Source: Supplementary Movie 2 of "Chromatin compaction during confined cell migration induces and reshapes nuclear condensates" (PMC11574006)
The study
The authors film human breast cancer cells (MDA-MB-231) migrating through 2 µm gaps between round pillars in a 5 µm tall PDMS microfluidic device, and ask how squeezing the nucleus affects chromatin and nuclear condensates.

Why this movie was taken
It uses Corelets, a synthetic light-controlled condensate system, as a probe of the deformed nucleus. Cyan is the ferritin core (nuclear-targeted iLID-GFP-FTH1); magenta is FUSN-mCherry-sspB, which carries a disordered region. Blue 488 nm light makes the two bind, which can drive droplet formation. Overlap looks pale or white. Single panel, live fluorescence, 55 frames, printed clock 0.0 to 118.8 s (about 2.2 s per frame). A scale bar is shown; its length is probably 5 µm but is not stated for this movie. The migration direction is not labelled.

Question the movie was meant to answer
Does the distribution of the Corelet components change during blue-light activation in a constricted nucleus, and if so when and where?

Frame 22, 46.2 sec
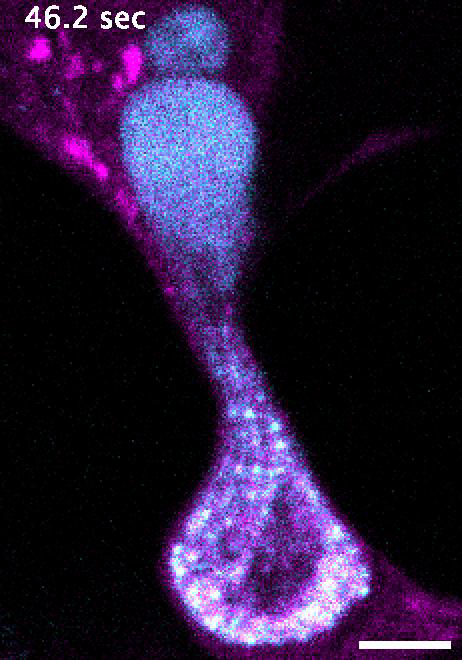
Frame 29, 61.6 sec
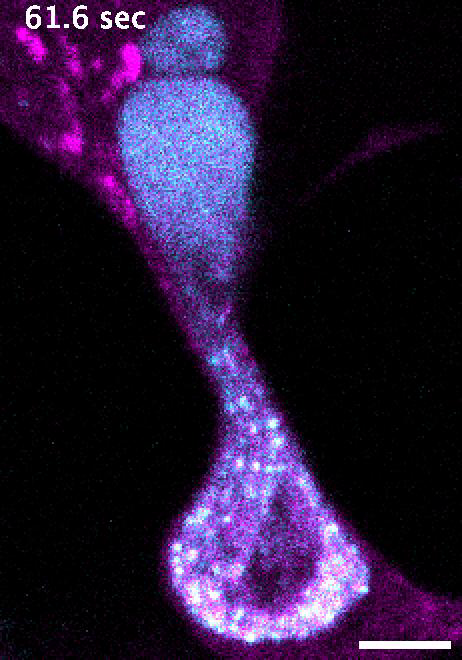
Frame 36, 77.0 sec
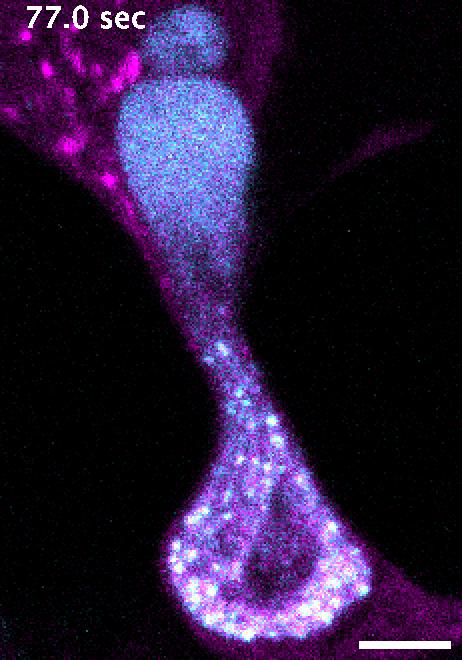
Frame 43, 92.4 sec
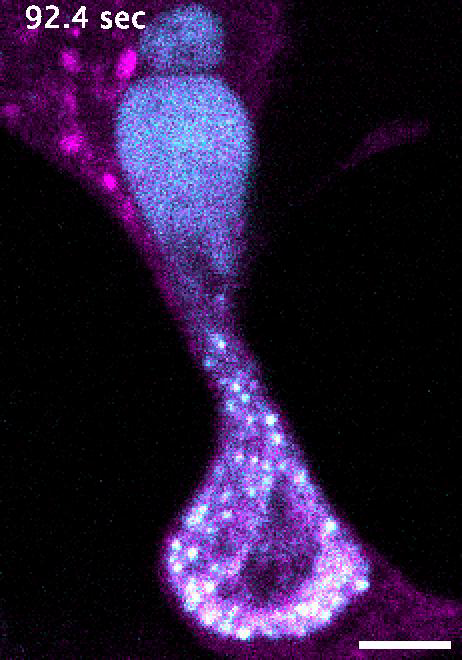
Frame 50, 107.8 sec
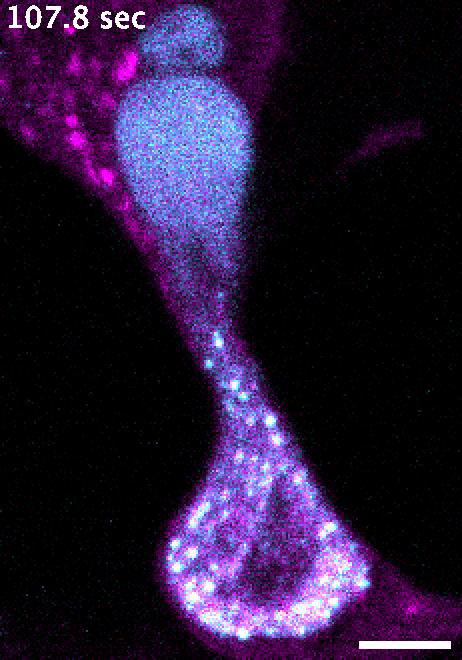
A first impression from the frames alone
The blurred core boundary sharpens into a core-poor pocket flanked by a core-rich tongue, instead of mixing away. Frames: at the start, cores fade gradually from the smooth lobe into the neck. From about 46 s, and most clearly from 70 s to the end, a distinct core-poor pocket has a core-rich tongue running along one side of it toward the neck. The pocket still carries FUSN signal. Diffusion alone should blur this boundary, so something keeps or makes it sharp. Inference: a plug of dense chromatin may be entering off-centre and excluding the large ferritin cores, while displaced core-rich nucleoplasm slips back along one wall. That would mean fluid nucleoplasm crosses first and the chromatin network invades it later. Alternatives: an envelope fold, cytoplasm overlying a thinner nucleus, or a tilt in focus.

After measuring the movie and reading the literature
Dark strip slides from neck into front lobe
In the one nucleus filmed with this probe, an off-centre strip holding little of a large light-controlled protein particle slides forward from the 2 µm neck into the particle-rich front lobe, leaving a particle-rich flank beside it; what the strip is made of was not tested.

This movie shows one nucleus, halfway through a 2 µm gap, with no histone, nucleolar or membrane label. What a dark region is made of therefore cannot be tested here. The first reader saw the blurred base of the front lobe turn into a core-poor pocket flanked by a core-rich tongue.

The pocket is real. Its core contrast with the flank changes by 38 grey levels, against at most 15 in 120 overlapping comparisons inside the lobe. But it does not form at 46 s. It is a dark band already in the neck, whose minimum moves from y≈315 to 279. Pocket and neck droplets both move forward in 6 of 6 intervals while the nuclear ends hardly move, so drift is excluded; their speeds match only weakly (r=0.40). The edge steepens on 1 of 3 lines. The tongue shows no net movement toward the neck, only a small early transient; it is best read as lobe material not yet displaced.

The likeliest cause, at a little under even odds, is stretched neck chromatin carried off-centre into the lobe. Both opened H2B nuclei have a chromatin-filled neck, and the paper's averaged flow map is forward. One of two opened H2B movies shows a leading cap low in H2B and high in 53BP1, in 10 of 10 frames from 120 to 210 min. Yet H2B in that cap never rises. The contrast evens out as chromatin behind dims, so the idea that chromatin later invades the cap came out unsupported in the one cell that allows a check; bleaching may contribute.

Two rivals remain open. The paper's Fig. 1d shows nucleoli drawn into strands through the neck, and the nucleolus-like void here is also core-poor with some FUSN. Local thinning or a groove is also possible: mixing lobe and cytoplasm predicts pocket red of 84-94 for three cytoplasm patches but 51 for the dimmest, against 58 measured. FUSN binds cores, so its own fall does not show exclusion by size.

That diffusion should blur the edge is a weak argument, because front-half cores have a FRAP mobile fraction near one third.

The source paper shows what looks like the same cell to 60 s and the general flow. I found no mention of this boundary in the text read, Figs 1, 2, 3, 5, 6, S4 or S5. Chromatin-poor blebs are known (PMC11883270). What is left as new is a modest description in one nucleus, testable with cores plus H2B and NPM1 in 3D.

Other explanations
1. A stretched nucleolar strand drawn through the neck (about 27%).
For: the paper's Fig. 1d shows nucleoli pulled into long thin strands through the neck into the front lobe; small ones pass in the NPM1 movie. The nucleolus-like trailing void is also core-poor with some FUSN (38/97 green/red late).
Against: the strip is a diffuse band spanning much of the neck. Not excluded; needs NPM1 with cores.

2. Fold, groove or thin nucleus with cytoplasm over it (about 22%).
For: both channels fall; single plane.
Against, but not decisive: mixing lobe and cytoplasm predicts pocket red 84, 88 or 94 for cytoplasm red of 72, 78 or 86, while 58 is measured. With the dimmest patch (29) the prediction is 51, close to 58. So thinning is excluded only if the overlying cytoplasm is as bright as most sampled patches.

3. Focus or tilt drift (about 4%). Against: neck condensates stay sharp and the ends nearly still.

4. Active sharpening by core binding or condensation (about 2%). Against: band dark from the start; only 1 of 3 lines steepens.

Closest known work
Nearest opened: PMC11574006 (source). Same: cell, device, probe; forward chromatin flow; slow core recovery in front; stretched nucleoli in the neck. New: only the description that a core-poor strip moves off-centre into the lobe of one nucleus, with one edge steepening.

PMC11883270 (opened, passages): DNA density in nuclear blebs about half that of the body. Same: chromatin-poor protrusion. Differs: no core probe; no moving boundary in the passages read.

PMC8750110 and PMC6257957 (opened, passages): reviews or studies of nuclear squeezing; nothing found on this boundary.

PMC13761373 (abstract opening only): NLS-GFP tracking of nuclear blebs.

From memory only, untested: Discher-group work on mobile nuclear factors segregating from chromatin in pores; not returned by checks.

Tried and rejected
- Pocket forming at about 46 s: rejected.
- Tongue growing back: no net growth; small transient in frames 11-20, within about two errors.
- Uniform sharpening: 1 of 3 lines only.
- Drift, duplicates, bleaching as causes: rejected.
- Speed matching of pocket and condensates as proof of one moving body: weak, r=0.40, n=6.
- Cytoplasm mixing as a firm exclusion of thinning: withdrawn, depends on the patch.
- Chromatin filling the 53BP1 cap: not seen; tip H2B does not rise. My first reading that the contrast was gone by frames 20-22 was also wrong: the ratio is still 1.9-4.2 there and 2.7 at frame 24.
- Red/green ratio to tell nucleolus from chromatin: not decisive; void values drift upward with time.
- Failed steps: script import, clipped lobe-top finder, tip finder locked to row 100 in some frames of a check, replaced in a check.

